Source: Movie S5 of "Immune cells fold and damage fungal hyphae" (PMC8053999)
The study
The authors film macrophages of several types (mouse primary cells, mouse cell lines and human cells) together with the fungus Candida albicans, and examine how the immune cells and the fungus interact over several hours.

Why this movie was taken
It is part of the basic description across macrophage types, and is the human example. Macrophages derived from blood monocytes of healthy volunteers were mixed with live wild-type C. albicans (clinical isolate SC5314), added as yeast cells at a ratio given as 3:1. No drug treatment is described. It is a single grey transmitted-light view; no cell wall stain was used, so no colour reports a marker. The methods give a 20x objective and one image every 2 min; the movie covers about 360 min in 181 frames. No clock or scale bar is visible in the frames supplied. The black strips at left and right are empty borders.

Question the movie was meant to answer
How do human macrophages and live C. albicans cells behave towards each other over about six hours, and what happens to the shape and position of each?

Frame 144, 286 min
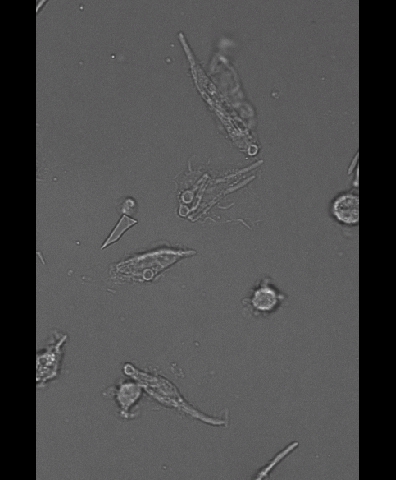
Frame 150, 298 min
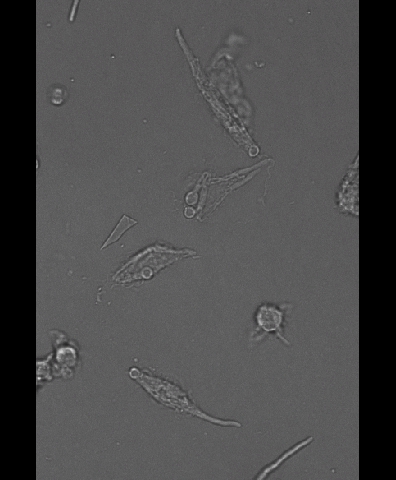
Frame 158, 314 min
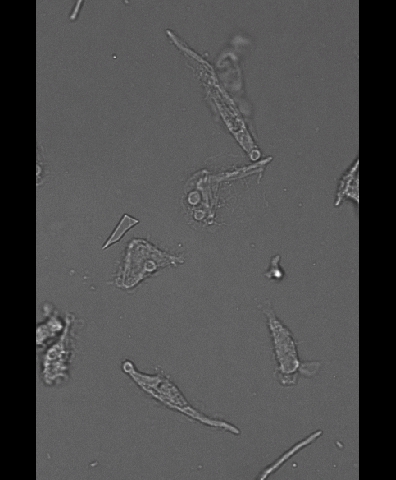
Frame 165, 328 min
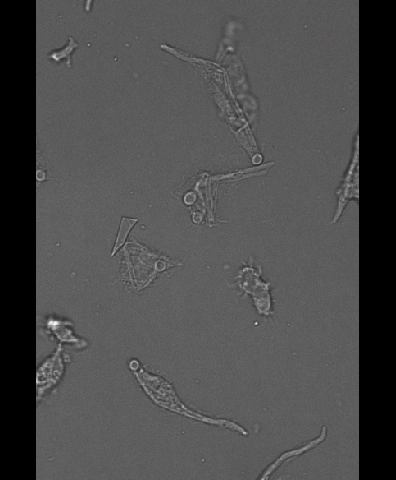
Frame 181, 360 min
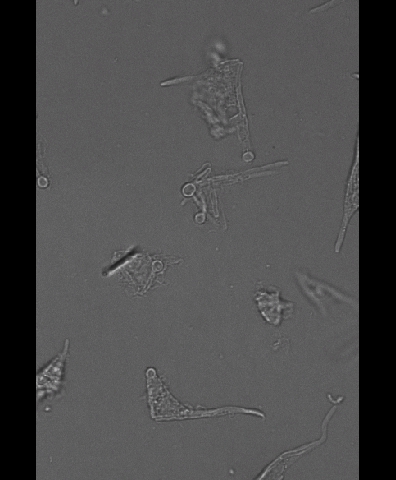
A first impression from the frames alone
A tightly folded hypha appears to come apart at its hairpin. Seen: two limbs meeting in a tight hairpin at 328 min later end separately and bluntly, with a gap by 360 min. Established: folding at septal junctions and fracture of internal hyphae by macrophages are known from other work. Inference: this would be a human-cell case in which fracture follows extreme bending by tens of minutes, suggesting fatigue or wall failure rather than an instant snap.

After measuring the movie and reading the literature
A folded hypha appears to come apart
In one human macrophage movie, one Candida filament that had been folded back on itself appears to come apart at the fold about 5 hours in, while its tip portion goes on lengthening; complete breakage was not proven.

First, what is missing. Proof of a complete break needs a wall or cytoplasm stain or a z-stack, and this movie has neither. My brightness test for a bridge between the ends was indecisive because it also dipped at another fold. No equivalent break was resolved in 0 of 5 other movies opened, including S1, whose legend reports one. Everything below is one fold of one hypha.

The geometry nevertheless supports the reader. At 206-262 min a single Candida hypha can be followed from the upper mother cell over a first fold (A), down a straight limb to a second fold (B), and on to its tip. Fold B tightens from 127 degrees at 222 min to 90 at 258, 35 at 290 and 21 at 312. Until 312 min both end marks lie within 5 px, the size of one vertex. They are 6-7.6 px apart from 314 min, 8-10 from 334 and 10-15 from 350. The A-B limb stays near 44-48 px (one outlier, 41.6; slight upward trend), and B-C near 42-46. Limbs sliding past each other at constant length argue against a migrating fold or a mix-up of hyphae. Both late ends are blunt, though faint in some frames. A hidden strip of wall could still join them; I put complete severing at 65%.

The reader's timing is corrected. Separation starts by 314 min, before the frames named. It follows the first measured bend by about 90 min but the fold's closure below 25 degrees by only about 10 min, while a third fold was forming. Fatigue is therefore untested, and a delay after extreme bending is not supported. Three milder folds in the same field showed no similar offset.

The distal part lengthened from 86 px at 310 min to 104 at 354, about its earlier 0.4 px/min; a 360 min reading of 112 is probably in error by several px. The neighbouring hypha doubled its rate in the same period, so it is no steady reference. If the break is complete, the tip portion outlived it by at least 40 min.

The source paper reports fracture at folded septa in mouse cells, breakage of fixed hyphae, and slower growth of folded hyphae in human macrophages. Its legend for this movie mentions folding only. PMC11482207 shows live fracture at a septal junction in mouse macrophages. This is thus a probable human-cell example of a known kind. Cause, septal position and role of the macrophage are inferred.

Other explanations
1) A flattened or out-of-plane wall tether, or an incomplete break. For: 2D transmitted light, indecisive bridge test, ends that stay adjacent at the S2 fold. Against: offset grows to 10-15 px without limb shortening. About 20-25%.
2) Two different hyphae. For: the lower mother's hypha lies over A-B at about 266-308 min. Against: continuous trace at 206-262 min and A-B length conserved. About 5%.
3) Fold migrates along an intact hypha. Against: neither limb shortens. About 3%.
4) Focus artefact. For: focus flickers and the far end is faint in some frames. Against: offset persists for 20+ frames at varying focus. About 3%.
5) Cause other than bending (phagosomal wall weakening, normal cell separation at a septum): untested, not excluded.
6) Fatigue: untestable here.

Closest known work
PMC8053999 (source, opened): folding and fracture at folded septa, including a live fracture in a mouse BMDM by the S1 legend. PMC11482207 (opened; nearest other paper): live 3D imaging of C. albicans in mouse thio-macs with arrows marking macrophage fracture of an internalised filament by a septal junction, and compartments dying individually. Left as new: a human-cell case, the angle-and-time course, and continued extension of the distal part, all from one event. PMC10581180 (opened, passages only): Cx43 and folding, no fracture in what was returned. PMC5519613 (abstract only): many A. niger apical compartments keep growing at an unchanged rate after the neighbouring compartment is cut; no macrophage.

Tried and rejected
Brightness bridge as proof of a break: rejected, it also dips at apex A. Whole-frame drift registration: unreliable. Averaged stacks: blurred by limb movement. Apex A as an intact control: ambiguous. S1 as positive control: break not resolved. Neighbouring hypha as growth control: it sped up from about 0.18 to 0.36 px/min (56, 62, 80 px at 278, 310, 360 min), so it is not a steady reference.

